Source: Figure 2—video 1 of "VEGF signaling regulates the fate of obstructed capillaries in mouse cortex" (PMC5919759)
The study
The authors use two-photon imaging through a cranial window over the somatosensory cortex of living mice to follow capillaries blocked naturally or by injected 4 µm fluorescent microspheres, and ask what becomes of them and what signalling is involved.

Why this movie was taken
It is a close, continuous view of one microsphere-obstructed capillary, complementing imaging sessions spaced hours or days apart. The mouse was under urethane anaesthesia. Red is the microsphere, injected into the tail vein. Green fills the vessels and is most likely dye-labelled blood plasma (FITC dextran), though the caption does not name it; in dyed plasma, moving red blood cells appear as dark streaks. Single panel, single focal plane, so parts of vessels outside the plane are not seen. The caption gives 3.6 s per frame and recordings of up to 6 h; the printed clock, counted from microsphere injection, runs from 130 to 165 min here. Scale bar 10 µm.

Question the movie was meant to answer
What happens over time to the microsphere and to blood flow in the capillary that holds it?

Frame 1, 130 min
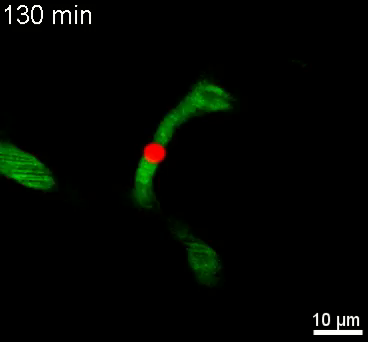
The capillary, a single endothelial tube wrapped in basement membrane, pericytes and astrocyte endfeet, normally carries red cells through the cortex in single file, each deforming to fit a lumen about as narrow as itself. A rigid 4 µm microsphere cannot deform, so it tests what happens when a segment is plugged: whether pressure eventually pushes the obstacle on, the vessel reopens around it, or the segment stays stalled. In other work, stalled capillaries may recanalize, expel the obstacle through the wall, or regress.

At 130 min after injection, the microsphere is lodged in a curved capillary, spanning essentially the whole lumen, which is close to 4 µm wide here. Labelled plasma fills the tube on both sides, so the lumen has not collapsed; dye could have entered from both ends or seeped past the sphere. Next to the plug the plasma lacks the clear oblique streaks that moving red cells leave in the neighbouring vessel and, more faintly, in the segment below, so red-cell flow is probably arrested locally while nearby vessels stay perfused. The dark-centred patch at the upper end could be a blood cell or a branch point. The gaps between segments may simply be vessel leaving the focal plane, and one frame cannot exclude slow plasma seepage.

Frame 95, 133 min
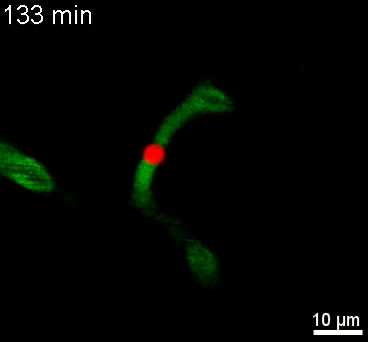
The capillary stays plugged: over three minutes the microsphere keeps its place relative to the vessel walls, so whatever pressure difference exists across it does not overcome its grip on the lumen. The plasma columns on both sides remain smooth and keep their width, with no sign of red cells entering or of the endothelial tube narrowing.

Blood does seem to move at the ends of this stalled segment. At the upper end the dark shape vanishes, then returns in different forms, so it is more likely passing blood cells than the fixed gap of a branch point, though a branch there could be what carries them. Below, the faint, streaked stretch now links the blocked arm to the lower vessel. Probably both arms are dead ends opening onto flowing branches: plasma fills them by mixing and diffusion, while red cells follow the flow past their mouths. Slow plasma leakage around the sphere remains possible.

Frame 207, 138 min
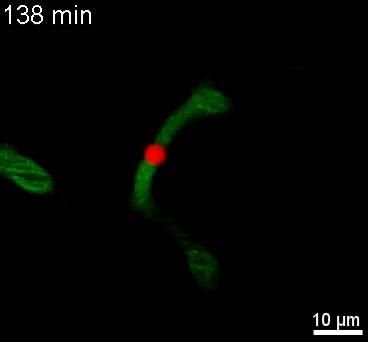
The capillary remains stalled, and the network around it keeps flowing. In five more minutes the microsphere does not advance along the lumen, and the plasma on either side stays smooth and the tube keeps its width, so there is no sign of expulsion, recanalization or constriction. The neighbouring vessel, by contrast, carries a fresh pattern of red-cell streaks each time, so cortical perfusion has not failed generally.

The dark shapes at the upper end keep disappearing and returning, and streaks recur in the lower vessel, which supports blood cells passing both mouths of the blocked segment. A very faint trail of plasma signal also runs from the neighbouring vessel toward the foot of the lower arm. My guess is that they meet at a branch mostly below or above the focal plane, where flow bypasses the plug. Such bypass routes would divert red cells and could leave only a small pressure difference to push the sphere, though neither pressure nor flow direction can be read here.

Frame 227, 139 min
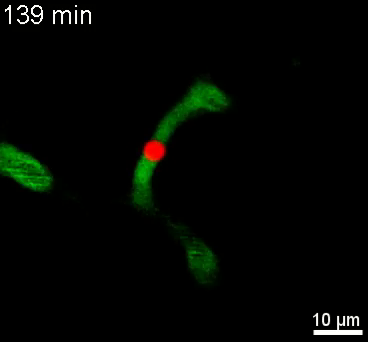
The capillary is still obstructed. The microsphere and the surrounding vessels shift together by less than a micrometre near the end of the interval, so the tissue or the focal plane moved and the sphere has not started to advance. Red cells keep passing through the neighbouring vessel and the lower one, where the streak pattern is renewed each time, and dark shapes still come and go at the upper mouth. Plasma in both blocked arms stays smooth, with no red cells resolved next to the plug.

The plasma signal rises abruptly in the stalled arms and the flowing vessels alike, together with the shift, so refocusing or a change in acquisition explains it better than returning flow. Even if fresh dye had arrived, dextran could probably diffuse along these roughly 10–15 µm dead ends within seconds to tens of seconds. Filled arms therefore do not show that plasma is getting past the sphere.

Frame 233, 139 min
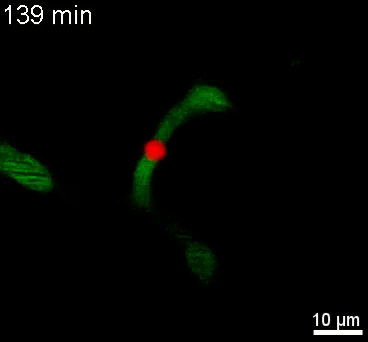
The capillary stays blocked while red cells keep flowing around it. Over these few scans, seconds apart, the microsphere holds its place in the lumen, and no red-cell streaks enter the plasma beside it. The neighbouring vessel shows a different set of streaks in every scan, some broad and some narrow and closely spaced. Its cells are therefore replaced faster than the 3.6 s sampling, though their speed cannot be read from this. At the upper mouth, dark streaks appear and are gone by the next scan, again suggesting that cells sweep past the opening without entering the blocked arm.

In the last scan the plasma signal drops by roughly a quarter or more in every vessel at once, including the freely flowing neighbour, while the vessels move very little. A change in focus or acquisition is the likeliest cause, because plasma could hardly leave stalled and flowing vessels together while the tube keeps its width. This quick reversal strengthens the view that the earlier rise was not returning flow.

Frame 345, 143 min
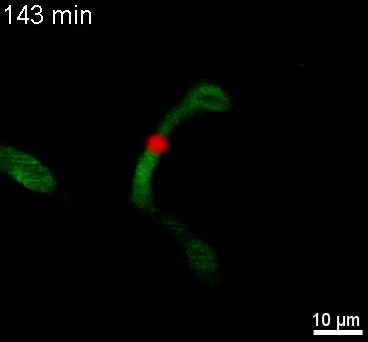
The microsphere has probably begun to creep along the lumen, the first sign that its hold on the endothelial tube is not fixed. It advances about 1.4 µm toward the upper mouth, mostly in the second half of the interval, while the upper mouth and neighbouring vessel do not shift with it. The lower plasma column lengthens behind it as the upper one shortens. A slightly higher pressure in the lower arm could nudge it, or the wall could be yielding or squeezing locally; neither force is visible. The sphere and upper arm also soften and dim, so some focal shift or local tissue deformation may contribute.

This is not reopening. The plug still spans the lumen, and no red-cell streaks enter the plasma beside it. Cells still pass the upper mouth, where dark gaps come and go, and the neighbouring vessel keeps renewing its streaks. The earlier view that pressure could not overcome the sphere's grip now needs qualifying: slow, partial slippage looks possible.

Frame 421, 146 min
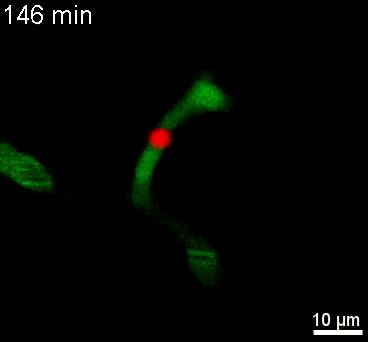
The microsphere keeps creeping toward the upper mouth, gaining about another 1.4 µm along the lumen. It moves slowly at first and more clearly in the last two minutes, while the upper arm shortens and the mouth barely moves. The sphere now looks crisp again, so the earlier softening does not explain its progress, which strengthens the case for real slippage. Steady submicrometre steps suggest a weak push working against wall friction, probably slightly higher pressure in the lower arm, though wall squeezing remains possible.

Late in the interval the upper mouth fills with smooth, bright plasma and its dark streaks disappear. Red cells may have stopped passing there, perhaps because flow slowed or cells took another branch, but a small focal change could also hide them. The neighbouring and lower vessels still carry red-cell streaks. The foot of the lower arm dims, which could mean cells entering or the tube tilting out of plane; no distinct cell follows the sphere, and the capillary remains plugged.

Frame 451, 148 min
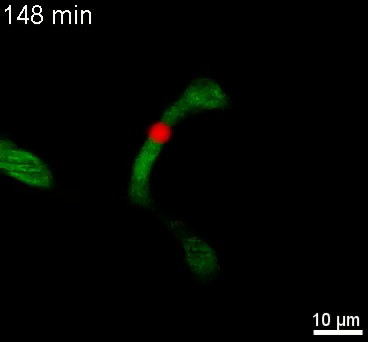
The capillary remains plugged, while red cells appear to resume passing its upper mouth. The mouth holds smooth plasma for most of the interval, then fine dark streaks cross it, followed by a mottled pattern and a rounder outline. The streaks precede the largest tissue shift, so returning cells explain them better than that movement does. The earlier smooth phase was probably a temporary lull in red-cell traffic, as happens when cells divide unevenly at capillary branches, although a small focal drift could contribute.

The microsphere moves about 1.2 µm toward the mouth, but some of this comes late, when the surrounding vessels shift the same way. Its true slip along the lumen is about 0.7 µm in a little over a minute, somewhat faster than before, so the push on it still looks weak against wall friction. The foot of the lower arm brightens again without any cell appearing behind the sphere, favouring tilt or focus over cell entry. Neighbouring vessels keep renewing their streaks, so bypass perfusion continues.

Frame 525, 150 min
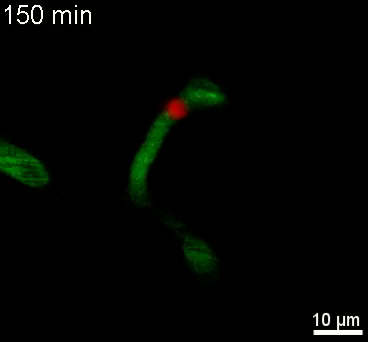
The microsphere breaks from creeping into a rapid slide along the lumen toward the upper mouth. It first advances about 2 µm in small steps, then covers roughly 4 µm within less than a minute, while the mouth and neighbouring vessels shift far less. This is therefore real transport and much firmer evidence of slippage than the earlier creep. Little of the upper arm remains ahead of the sphere.

Plasma extends behind it, and the stretch it leaves stays open at about its former width. Higher pressure in the lower arm probably drives it, and the acceleration suggests that resistance fell, perhaps because the lumen widens near the branch or static friction gave way. The absence of local narrowing behind the sphere makes wall squeezing less likely.

The sphere dims slightly at the end, probably as it leaves the focal plane. It remains inside the vessel, so this looks like the start of intravascular clearance. No red cells follow it yet, while the neighbouring vessel still carries them.

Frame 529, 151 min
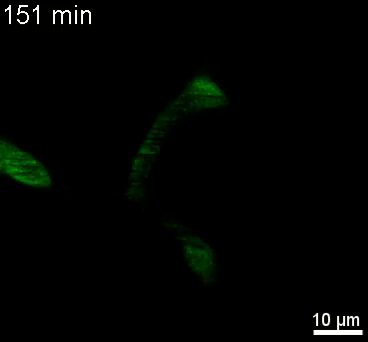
The capillary recanalizes within seconds. The microsphere slides almost 3 µm more to the edge of the upper mouth, dimming as it leaves the focal plane while smooth, cell-free plasma still trails it. By the next sampled scan, about 5 s later, the sphere is gone and dark red-cell streaks cross the whole formerly stalled segment. The plasma signal falls there, probably because red cells now displace dye, while the neighbouring vessel stays bright and in place, so focal drift alone cannot explain the change.

Such prompt return of red cells suggests that a pressure difference persisted across the plug and wall friction was the main barrier. The endothelial tube had stayed open, so it needed no visible widening. Flow probably runs from the lower arm toward the mouth, the way the sphere travelled, although the streaks do not give direction. No sphere is seen outside the vessel, which favours washout into the branch over extravasation, but its final destination is out of view.

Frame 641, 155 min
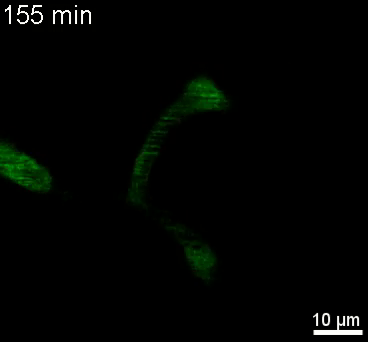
The recanalized capillary sustains its flow: for about four minutes after the microsphere left, nearly every scan shows a new pattern of red-cell streaks across the formerly stalled segment. The bright bands between them are probably plasma gaps between passing cells. Red cells are therefore replaced within the sampling interval, though neither speed nor direction can be read. Supply lapses briefly at about 154 min: one scan shows smooth plasma in much of the segment, and the next shows it filling the link at the segment's foot and the lower vessel. Streaks are back about 5 s later, so this was probably a short cell-poor stretch and not a stall. Otherwise the plasma signal stays below its stalled level, as expected when red cells occupy much of the lumen.

The endothelial tube shows no lasting narrowing, with no sign of renewed plugging or a pool of dye outside it. At least twenty minutes of observed blockage thus left no obvious narrowing or gross leak, although subtler injury would be invisible here. The link filling with plasma is consistent with a continuous flow path to the lower vessel. The neighbouring vessel keeps renewing its streaks, so reopening has not visibly deprived it of red cells.

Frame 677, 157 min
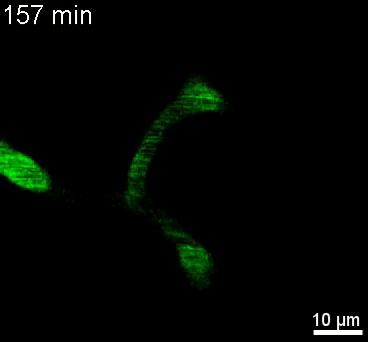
The recanalized capillary keeps flowing, but red cells pass through it unevenly. Early in the interval, one scan shows the reopened segment, the faint link at its foot and the lower vessel all filled with smoother, brighter plasma, while the neighbouring vessel still carries red-cell streaks. Streaks are back in the segment by the next sampled scan, about 5 s later. This was probably a brief cell-poor stretch of plasma, as arises in other microvascular networks when cells divide unequally at branches. Its shared appearance supports a continuous path between the lower vessel and the segment, and the vessels hardly move, so a focal shift is a weaker explanation. A new blockage is unlikely, because no sphere or lasting stall appears.

At the end, plasma signal roughly doubles in every vessel from one scan to the next as they shift by about a micrometre, so changed acquisition or refocusing explains it better than faster flow. Streaks persist and the tube shows no narrowing. The faint trail from the neighbouring vessel also becomes easier to see, but the general brightening could account for that, so a branch from there to the segment's foot remains a guess.

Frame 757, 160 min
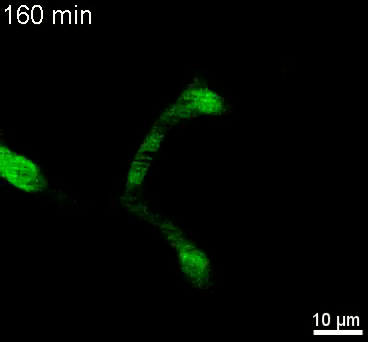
The reopened capillary is still carrying red cells about nine minutes after the microsphere left, and the supply of cells remains uneven. Every sampled scan shows a new set of dark streaks across the segment. Most are closely spaced, but in the last scan a few streaks separate broad bands of plasma, and the upper mouth and lower vessel look smoother and brighter. Fewer red cells were probably entering at that moment, as expected when cells divide unequally at branches. The streaks remain thin, which argues against a new stall. The neighbouring vessel also becomes smoother then, so a small focal shift may contribute.

The endothelial tube shows no lasting narrowing, and no dye pools outside it. The faint link to the lower vessel looks more continuous at the end, supporting one flow path. The trail from the neighbouring vessel only flickers and never bridges the gap to the segment's foot, so an out-of-plane branch there remains a guess.

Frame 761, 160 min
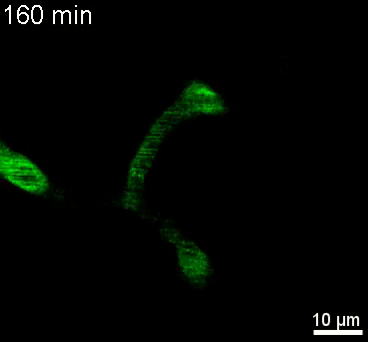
The reopened capillary regains a dense train of red cells within seconds, so the cell-poor stretch was only a brief unevenness in supply. By the next scan the broad plasma bands have broken up, and by the second, closely spaced dark streaks cross most of the segment. Dark streaks also cross the upper mouth in the first of these scans, and the neighbouring vessel becomes streaked again. The tube keeps its width and no plug appears.

The link to the lower vessel fades in the same scan that streaks return above it. Red cells probably re-entered the link as well and displaced its plasma, although a small focal shift may contribute, because the lower vessel moves slightly and the segment's foot brightens and broadens. An interruption of flow is unlikely, because red cells keep renewing the pattern above. Faint plasma specks now lie beside both the foot and the neighbouring vessel, but they do not join, so a branch between them remains a guess.

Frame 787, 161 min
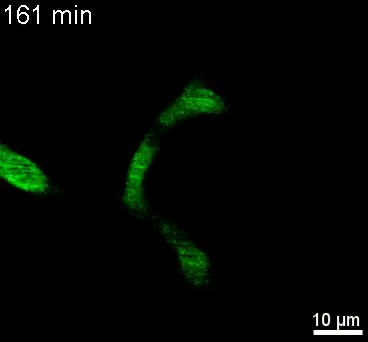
Flow in the reopened capillary may have faltered, this time without the microsphere. For almost the whole minute red cells keep renewing closely spaced streaks along the segment, including in the scan about 5 s before the end. In the last scan smooth, bright plasma replaces them on both sides of a dark gap roughly 4 µm long. This resembles the earlier blocked state. A fast-moving cell would normally be drawn as thin streaks by the scan, so something unlabelled is probably lodged there or moving slowly: one or a few red cells, part of a white cell, or a small platelet clump. No microsphere signal appears in the gap.

Local wall constriction is possible, but so abrupt an onset fits a cell better, and the tube keeps its width on either side. A focal shift alone would not remove the streaks, and the neighbouring and lower vessels still carry them, so any arrest is local. Smooth plasma by itself would also fit another cell-poor stretch, as seen earlier after reopening. One scan cannot separate a lasting stall from a slow cell about to pass.

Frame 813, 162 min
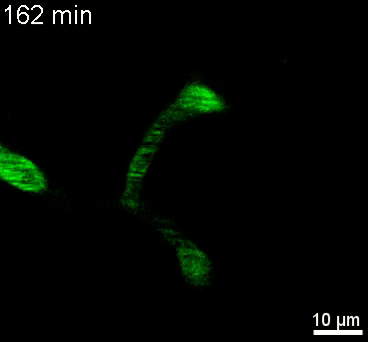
The capillary clears itself within seconds: the apparent second stall was at most a very brief interruption of flow. By the next sampled scan, about 5 s later, the dark gap is gone and red-cell streaks cross the whole reopened segment. Every later scan shows a different streak pattern, while the plasma signal falls back as red cells again take up lumen space. Streaks were also present about 5 s before the gap, so the interruption lasted less than 10 s. In other mouse cortex, most capillary stalls last under 8 s [PMC10495839], so such an event need not mean damage from the earlier blockage.

An unlabelled blood cell that slowed and then squeezed through, preceded and followed by cell-free plasma, is the likeliest cause. White cells do this in other capillaries because they are larger and stiffer than red cells, but its identity is not visible here. Unlike the rigid microsphere, such a cell can deform and move on. No queue of red cells is seen on either side of the gap; they may have been diverted at a branch, or the pause was too short for one to form. The tube keeps its width and no local narrowing persists, which gives wall constriction little support.

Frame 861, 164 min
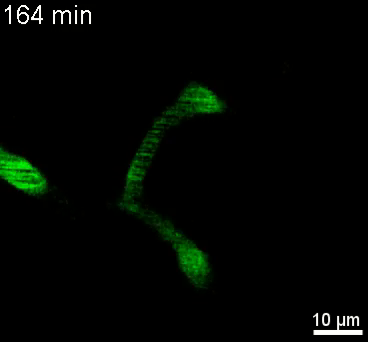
The reopened capillary keeps carrying red cells, now about 13 minutes after the microsphere left. For nearly two minutes almost every scan shows a new set of closely spaced streaks along the segment, and no lasting plug returns. Supply lapses briefly twice: at about 163 min smooth plasma fills the upper half of the segment in one scan, and just under a minute later it fills almost the whole segment. Each time streaks are back about 5 s later, so these were probably cell-poor stretches of plasma and not stalls. In the plasma-filled scan the endothelial tube is about as wide as it was during the blockage, so it has not narrowed.

In the last scan, the link at the segment's foot becomes continuous and, with the lower vessel, fills with smoother, brighter plasma, while streaks persist in the segment and the neighbouring vessel. This was probably another cell-poor stretch, now in the lower vessel and link. The vessels hardly move in that scan, so a focal shift is a weaker explanation. A new stall there is unlikely while red cells still streak the connected segment, but one scan cannot show how long the change lasts. The link's reappearance again favours a single flow path.

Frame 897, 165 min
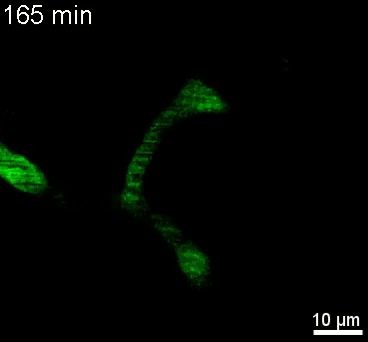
The reopened capillary still carries red cells about 14 minutes after the microsphere left, and the latest cell-poor stretch was short-lived. By the next sampled scan, about 5 s later, the link's smooth plasma is gone, and dark streaks again cross it below the segment's foot and recur there afterwards. The vessels hold their position while this happens, which supports uneven red-cell supply over both a new stall and a focal change. The segment carries a new streak pattern in every scan, and the neighbouring vessel stays perfused.

In the last scan, the segment's foot shows coarser dark gaps edged by plasma. These may be red cells passing more slowly in single file, but one scan cannot establish that.

As the record ends, the endothelial tube shows no lasting narrowing, with no sphere, lasting plug or pool of leaked dye. In this capillary, then, the obstruction ended by slippage and probable washout along the lumen, with prompt return of flow. The sphere's later fate, subtle wall injury and any signalling involved remain unseen.

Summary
A cortical capillary carries red cells in single file through a tube barely wider than the 4 µm microsphere, so one rigid sphere can stop its flow while branches keep neighbouring vessels perfused. From 130 to about 139 min the sphere held its place. Smooth plasma filled the lumen on both sides, and red cells kept streaking the neighbouring vessel and passing the upper mouth. From about 141 min the sphere crept at roughly half a micrometre per minute, then almost twice as fast from 148 min, probably pushed by slightly higher pressure in the lower arm against wall friction. At about 150 min it slid some 3.5 µm in about 15 s, and at 151 min it left the focal plane at the upper mouth. Red-cell streaks crossed the segment by the next sampled scan, about 5 s later. Flow then continued to 165 min, with several cell-poor stretches each gone within seconds and one possible interruption of less than 10 s at 161 min. The tube showed no lasting narrowing.

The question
The microsphere stayed lodged, crept, then slid along the lumen and disappeared at the upper mouth, and red-cell flow returned within seconds. The movie answers clearly for this capillary's flow: smooth plasma beside the sphere at 130 and 139 min shows local arrest, while streaks at 151, 160 and 165 min show recanalization that lasted to the end of the record. It answers only partly for the sphere. Its slide at 150–151 min and the absence of any sphere outside the vessel favour washout into a branch, but its destination lies out of plane. Other work reports that most obstructed cortical capillaries that recanalize return the obstruction to the circulation [PMC9204343]. One capillary cannot show how common this outcome is, and the signalling involved is not visible.

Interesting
First, the sphere crept for about nine minutes, speeding up before it slid. Friction against the endothelial surface may have been the main barrier, with resistance falling near the wider mouth. I am confident of the slide and of the creep, which remains after tissue drift is allowed for, and unsure of the cause. Labelling the endothelium and pericytes, tracking the sphere in volumes, and altering the glycocalyx or pericyte tone would test this.

Second, an unlabelled gap about 4 µm long appeared in a single sampled scan ten minutes after reopening, between smooth plasma columns. A slow white cell is plausible, but it was gone within seconds, and most capillary stalls in other mouse cortex are also shorter than 8 s [PMC10495839], so a wall altered by the blockage is not needed to explain it. Leukocyte and platelet labels, faster scans and comparison with never-blocked capillaries would help.

Third, red-cell supply was uneven. Streaks lapsed at the mouth for minutes before release, and afterwards smooth plasma filled part or all of the segment or its link in isolated scans at about 154, 156, 160, 163 and 164 min. Unequal division of cells at branches could explain this; confidence is moderate for the later episodes, most of which came without tissue shift, and lower for the mouth, where focus may have drifted. Line scans of cell flux in all connected branches, before and after obstruction, would show whether blockage changes it.

